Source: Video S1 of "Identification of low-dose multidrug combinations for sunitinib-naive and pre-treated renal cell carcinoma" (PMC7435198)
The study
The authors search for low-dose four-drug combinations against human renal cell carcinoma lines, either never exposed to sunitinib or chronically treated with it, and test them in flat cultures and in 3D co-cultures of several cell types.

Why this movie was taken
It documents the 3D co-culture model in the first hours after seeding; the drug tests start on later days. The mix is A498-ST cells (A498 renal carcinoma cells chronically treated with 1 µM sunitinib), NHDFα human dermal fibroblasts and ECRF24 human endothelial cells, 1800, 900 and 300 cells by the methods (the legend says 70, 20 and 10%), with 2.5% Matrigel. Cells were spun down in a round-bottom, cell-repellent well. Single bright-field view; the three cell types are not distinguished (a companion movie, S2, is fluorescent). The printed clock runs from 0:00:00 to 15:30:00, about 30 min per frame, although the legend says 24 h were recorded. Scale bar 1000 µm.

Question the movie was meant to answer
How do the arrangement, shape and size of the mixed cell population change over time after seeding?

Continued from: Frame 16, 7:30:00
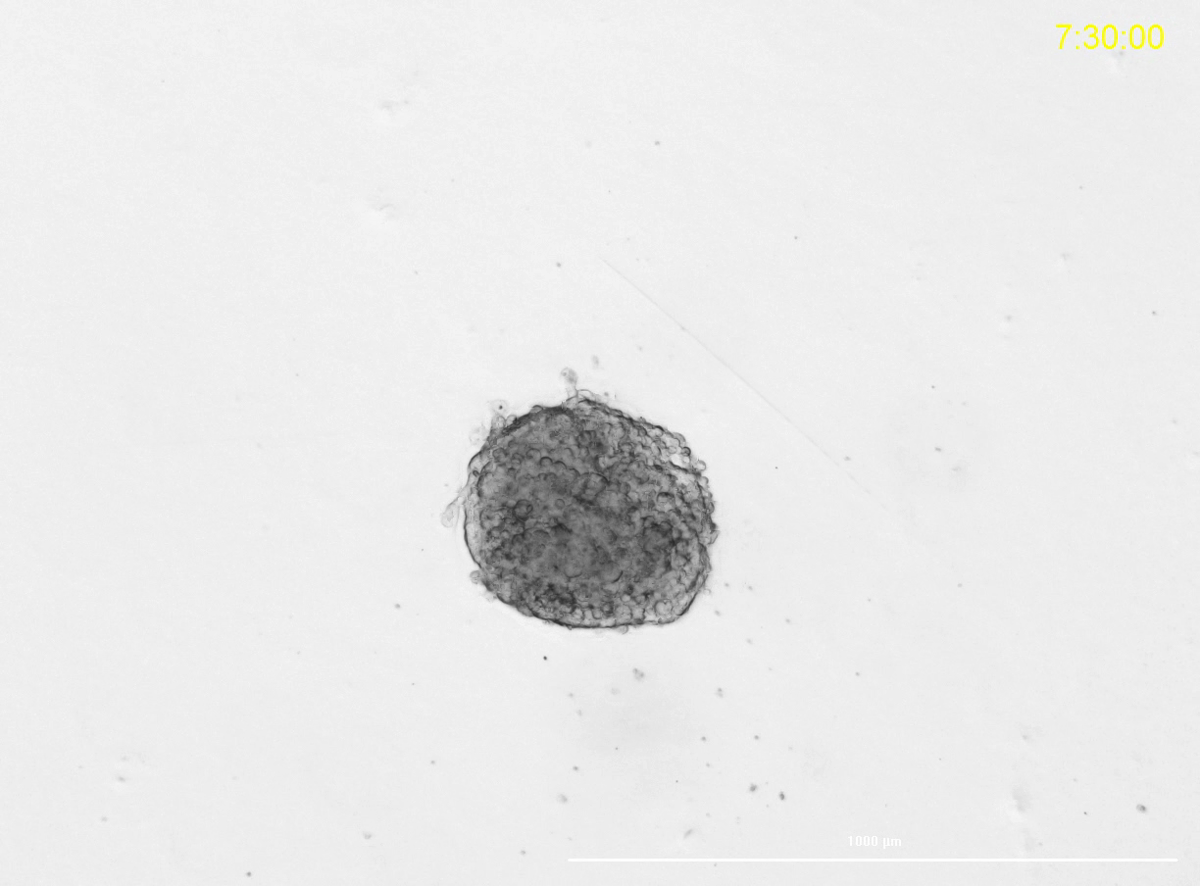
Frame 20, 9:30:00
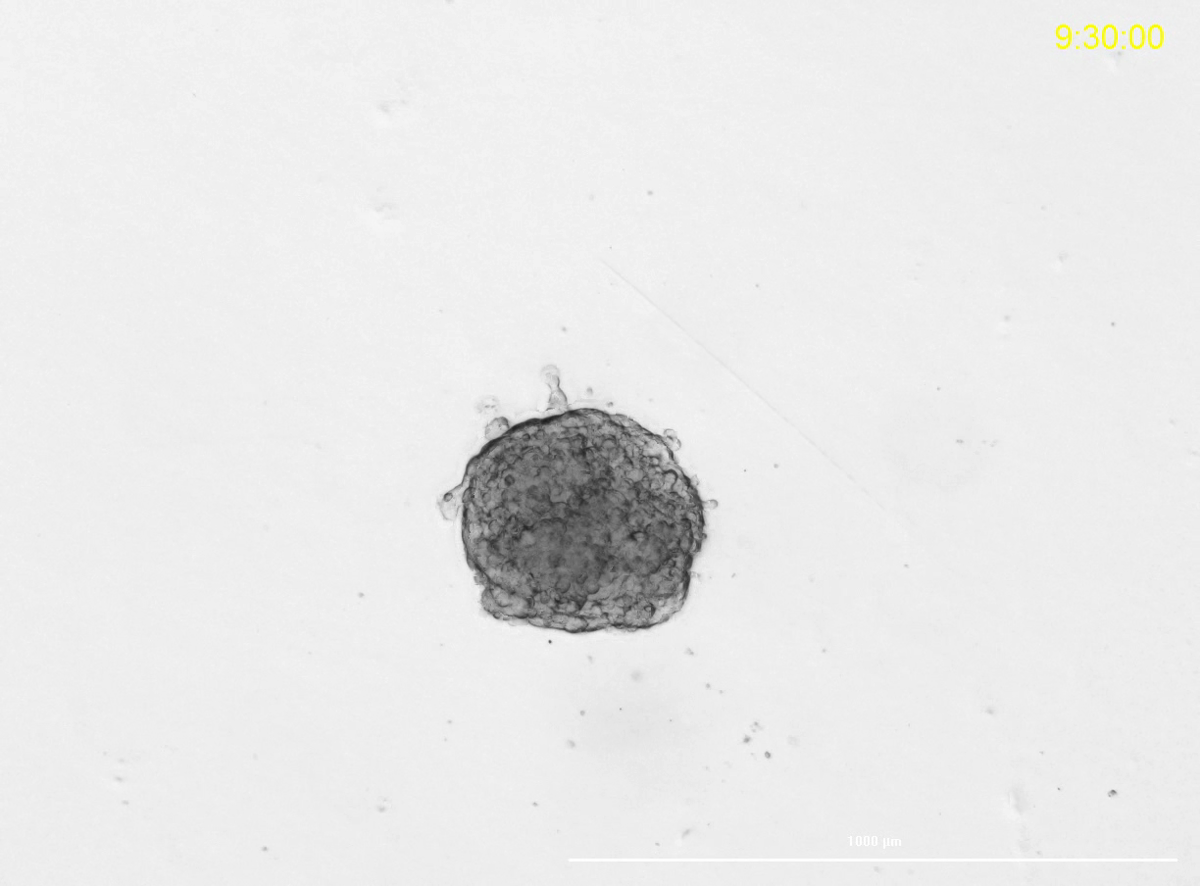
The aggregate is tightening its upper surface while its lower part reorganises. The lagging upper-right flank flattens into a much smoother edge with only a few protruding cells, and the upper-left rim becomes a dark, taut contour. Slow compaction resumes after the pause: width eases to about 0.40 mm and projected area falls by about 4%. Shared actomyosin tension through maturing contacts would fit this.

The surface is not yet permanent, however. Cells along the lower edge, which looked settled at 7:30, bulge out again and then form a paler, probably thinner lip beneath the dense mass, with a step on its left and a squared corner on its right. This band may be drawn in more slowly, or the aggregate may be tilting.

Several rounded bodies stay outside the tightening rim. The upper stalk more than doubles in length, mostly because the rim beneath it retreats while its tip moves outward only slightly, so it is largely exposed rather than actively growing. In the companion fluorescent recording, the stalk and the pale body on the left carry faint carcinoma label, so they probably come from A498-ST cells. Their persistence favours exclusion or weak attachment, but does not show whether these cells are alive.

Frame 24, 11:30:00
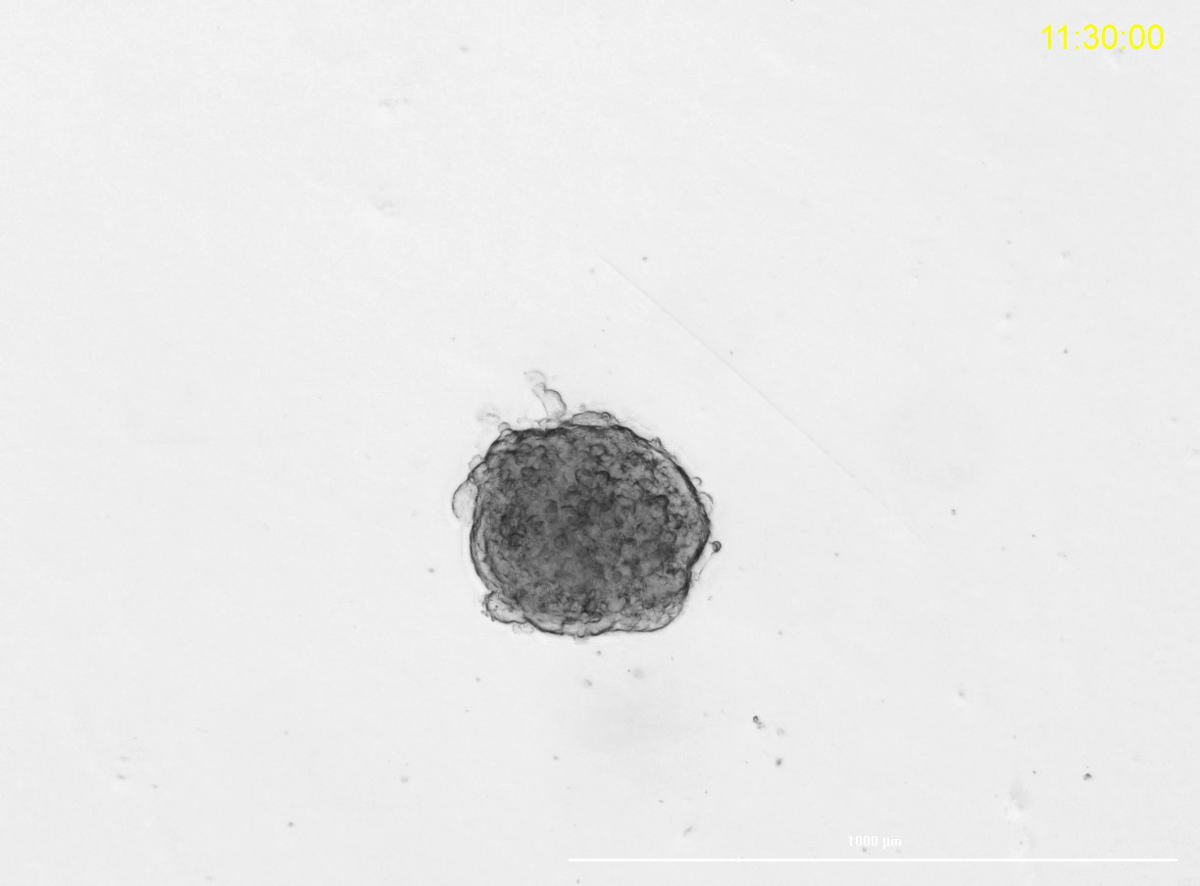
The aggregate is shrinking only slightly and is now mainly remodelling its surface. Its width holds near 0.40 mm and its projected area falls by about 3% in two hours, while the knobbly upper-right flank becomes a dark, nearly straight contour. The round body beside the upper-left rim flattens into the edge, so some cells outside it can still be taken in. Maturing contacts and shared cortical tension would explain both changes, while resistance from already packed cells probably limits further compaction.

A thin, pale layer now follows parts of the rim, notably the left flank and top. Surface cells may be flattening over the mass, though a curved edge slightly out of focus could look similar. The lower lip is partly drawn in by 10:30, then bulges again, which favours reversible rearrangement or tilting over steady incorporation.

On the right flank a pale sleeve lifts from the rim at 11:00, and by 11:30 a small dark body stands off there on a thin tether. A bleb, a stretched protrusion or a cell being extruded could look like this. The upper stalk persists and bends, while the pale body on the left broadens against the flank; its smooth, empty look does not settle between spreading, swelling and blebbing.

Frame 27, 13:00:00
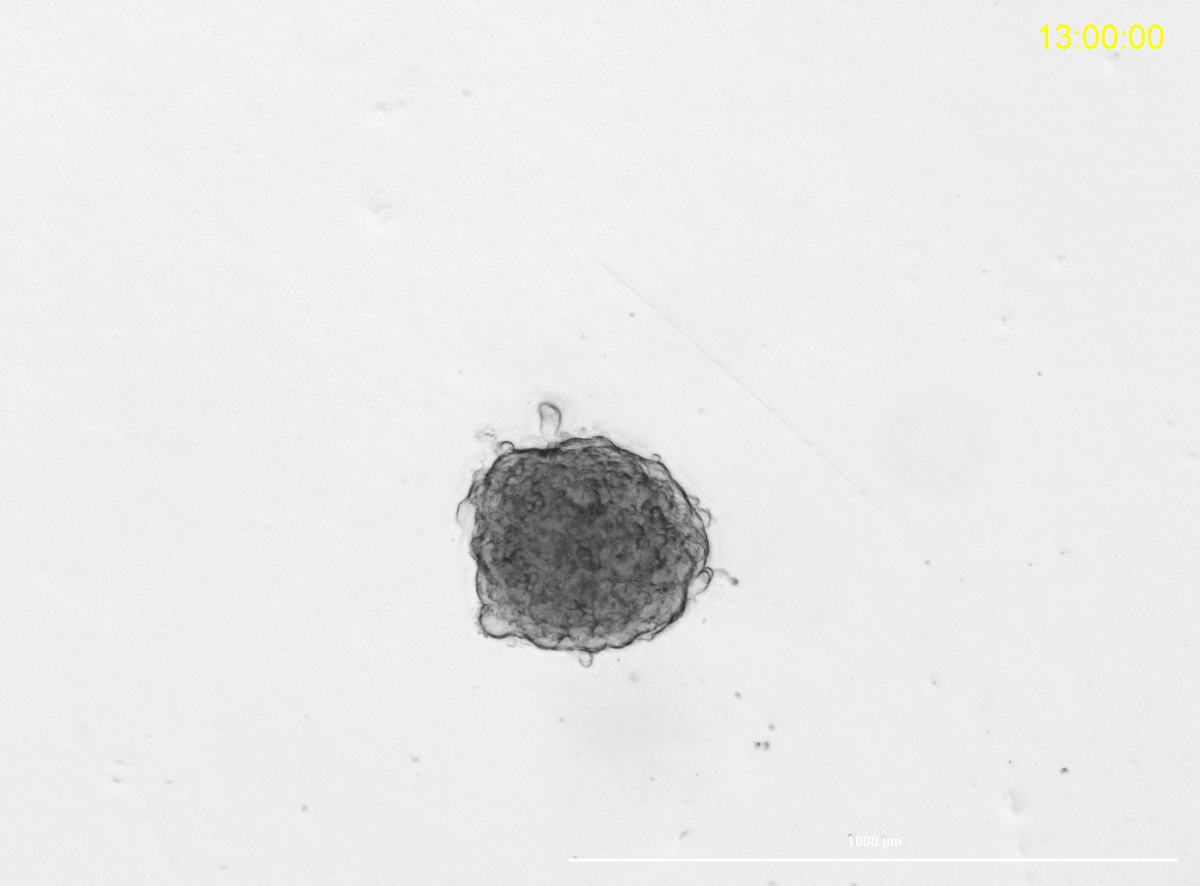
The aggregate still tightens a little while its surface is reworked. Width eases to about 0.39 mm and projected area falls by about 4%, so active tension still slightly exceeds the resistance of packed cells. The squared lower-right corner is drawn into a rounded slope, which fits tension shared around the rim. In contrast, the smooth upper-right contour noted at 11:30 becomes scalloped again, so that sector had not stably sealed, though a focus change could exaggerate this. Inside, the companion fluorescent recording shows the fibroblast patches joining into one central mass over this interval.

Small bodies keep emerging at the edge. The one beneath the mass, standing clear by 12:30, carries strong endothelial label and comes from an endothelial clump at the rim, so it is probably an endothelial cell, or part of one, being pushed out. On the right flank, a rounded bulge enlarges beside the tethered dark body, which moves outward; that pair is only faintly labelled, and blebbing, protrusion or extrusion all remain possible. The upper stalk shortens to a single knob and the pale left body narrows against the flank, which fits reversible shape change better than continued outgrowth. The lower-left bulge remains, so local cohesion is still uneven.

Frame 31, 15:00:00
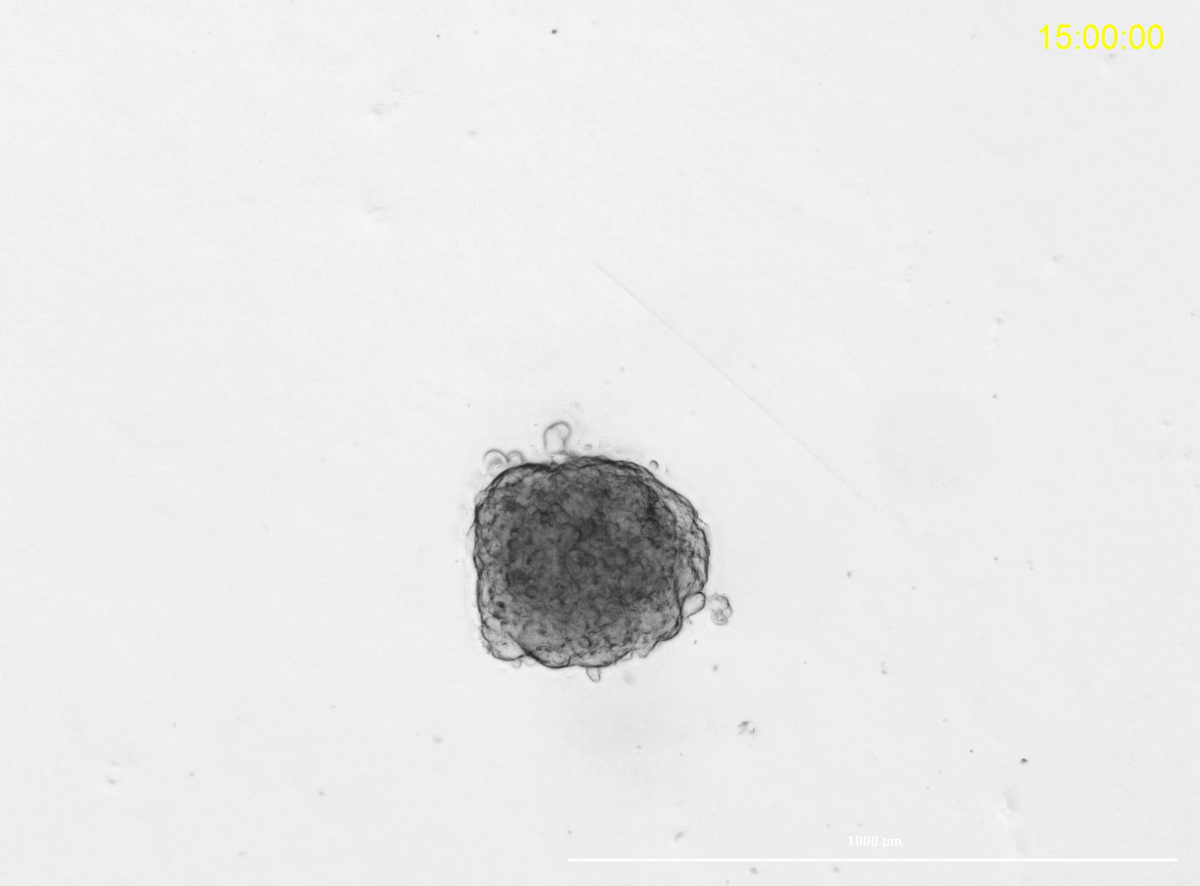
The aggregate now holds its size while surface bodies keep changing shape. Width stays near 0.39 mm and projected area changes by no more than a few percent from 13:00 on, which fits a near-balance between contractile tension and packing resistance.

The clearest event is on the right flank. The tethered strand first thickens into a sleeve-like process by 14:00, then bends, shortens and rounds into a compact, granular body beside the rim. A cell losing its extension, as actomyosin tension rounds it up, would fit; so would a damaged cell collapsing after extrusion. The granular texture hints at damage but does not prove it. In the companion fluorescent recording the process has only faint carcinoma label plus one bright endothelial speck, so it is probably mostly A498-ST material.

Elsewhere, the pale body on the left flank is no longer distinct by 15:00, probably flattened in or collapsed, while smooth round bodies swell at the upper-left rim. The upper-right contour smooths by 14:00, then a paler, multi-contoured shoulder appears on the right, as expected if surface cells overlap loosely or the aggregate tilts. The lower-left bulge persists, so rounding remains incomplete.

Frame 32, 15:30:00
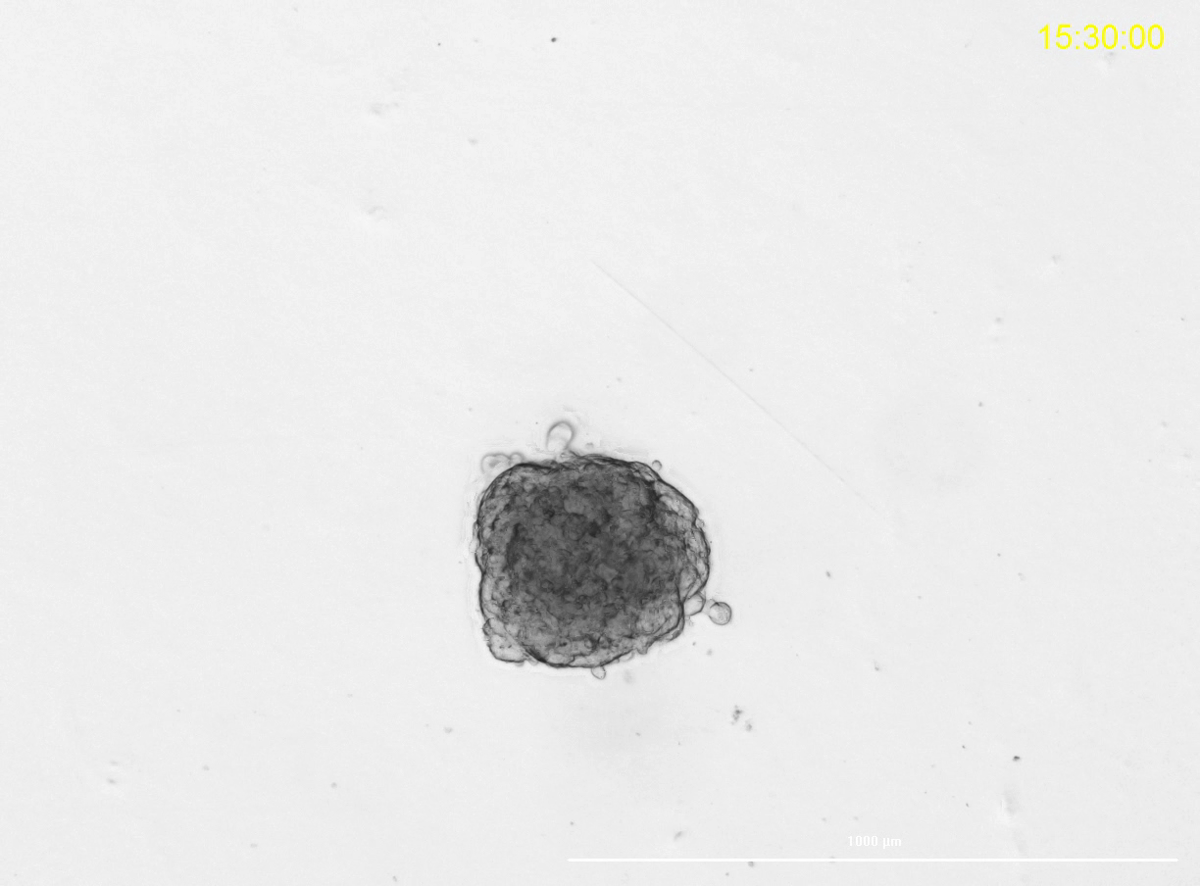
The aggregate ends the recording at its plateau, still about 0.39 mm wide with no measurable change in area, while single surface bodies keep changing shape. Beside the right flank, the lumpy, granular body becomes a smooth sphere within half an hour. Blebs may have retracted or merged as cortical tension rounded a cell, or a damaged cell may have swollen. At nearly 40 µm it is wider than the roughly 20 to 30 µm round cells seen earlier at the rim, which favours swelling but does not prove it. The granular texture noted at 15:00 was therefore a passing state, and weak evidence of damage.

The lower-left bulge and paler right shoulder persist, so the mass is cohesive but not yet spherical. Over 15.5 hours, its width has fallen by almost 40% and its projected area by nearly 60%, most of it within the first two hours. Compaction then paused while the surface sealed, and a further tenth of the remaining area went between 7:30 and 13:00. Bright field leaves the cell types unresolved, but the companion fluorescent recording of this aggregate ends with fibroblasts gathered in the centre, carcinoma cells throughout and forming much of the border, and endothelial cells scattered in small clumps. Depth and viability remain unknown.

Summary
About 3000 sunitinib-treated carcinoma cells, fibroblasts and endothelial cells had only one another and sparse Matrigel to hold. They went from a loose, thin pile of round cells to one cohesive mass. The first step was fast: projected area roughly halved by 1:30 as gaps closed and width fell from about 0.63 to 0.44 mm. With no visible shedding, the cells must have packed closer or piled deeper, which fits the darkening interior. Integrin and cadherin adhesion with actomyosin contraction is the likely cause, from other spheroid work, although settling may have helped.

Compaction then nearly paused. From about 2:30 to 7:30 projected area stayed within a few percent while, from about 5:30, rim cells merged sector by sector into a taut contour, with local reversals. Between 7:30 and 13:00 the aggregate slowly lost another tenth of its area, and from 13:00 to 15:30 its width stayed near 0.39 mm while surface bodies kept changing shape. Contractile tension and packing resistance may then have nearly balanced.

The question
The movie answers most of this. Size is clear: width falls almost 40% and projected area nearly 60%, mostly in the first two hours (0:00 to 2:00), with a pause, a slower second decline and a plateau from about 13:00. Shape is fairly clear: a gapped, lobed cluster (0:00) becomes a rounded, knobbly mass (1:30), gains a smooth rim (5:30 to 11:30), and ends cohesive but still lopsided (15:30). Arrangement is only partly answered in bright field, where cells pack and individual outlines fade but types look alike. The companion fluorescent recording of the same aggregate fills part of the gap: fibroblasts start in scattered patches, gather inside by 5:30 and form one central mass by about 13:00, within carcinoma cells and scattered endothelial clumps. Depth and viability are unseen, and the clock stops at 15.5 of the stated 24 h.

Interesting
First, compaction and surface sealing are separate in time: half the area is gone by 1:30, but a continuous edge appears only near 5:30, while area is not falling. Early pull and later junction maturation may be separate steps. I am confident of the order, less of the cause. Myosin, integrin or cadherin inhibitors, each added early or late, would test it, with fixed cells controlling for settling.

Second, the fibroblasts sort inward although bright field shows no lasting core. The share of their signal in the inner half of the projected area rises from about 60% to 90% by 7:30, against about 57% to 74% for the carcinoma label. In tumour spheroids mixed with cancer-associated fibroblasts, fibroblasts likewise went to the core or stayed mixed, and formed no outer shell when seeded together (PMC13684131). Stronger fibroblast contraction or cohesion could cause this. Confidence is moderate, because this is one well in a flat projection; confocal depth imaging, and fibroblasts with reduced myosin activity, would test it.

Third, stalks and round bodies persist outside the rim. One beneath the mass is endothelial and leaves a clump at the edge by 12:30. Another, on the right, is faintly carcinoma-labelled and changes from a tethered strand to a granular body, then to a smooth sphere nearly 40 µm across (13:00 to 15:30). It may be a retracting cell or a damaged, swelling one. The shape change is certain, its meaning is not. Live/dead dyes would decide.

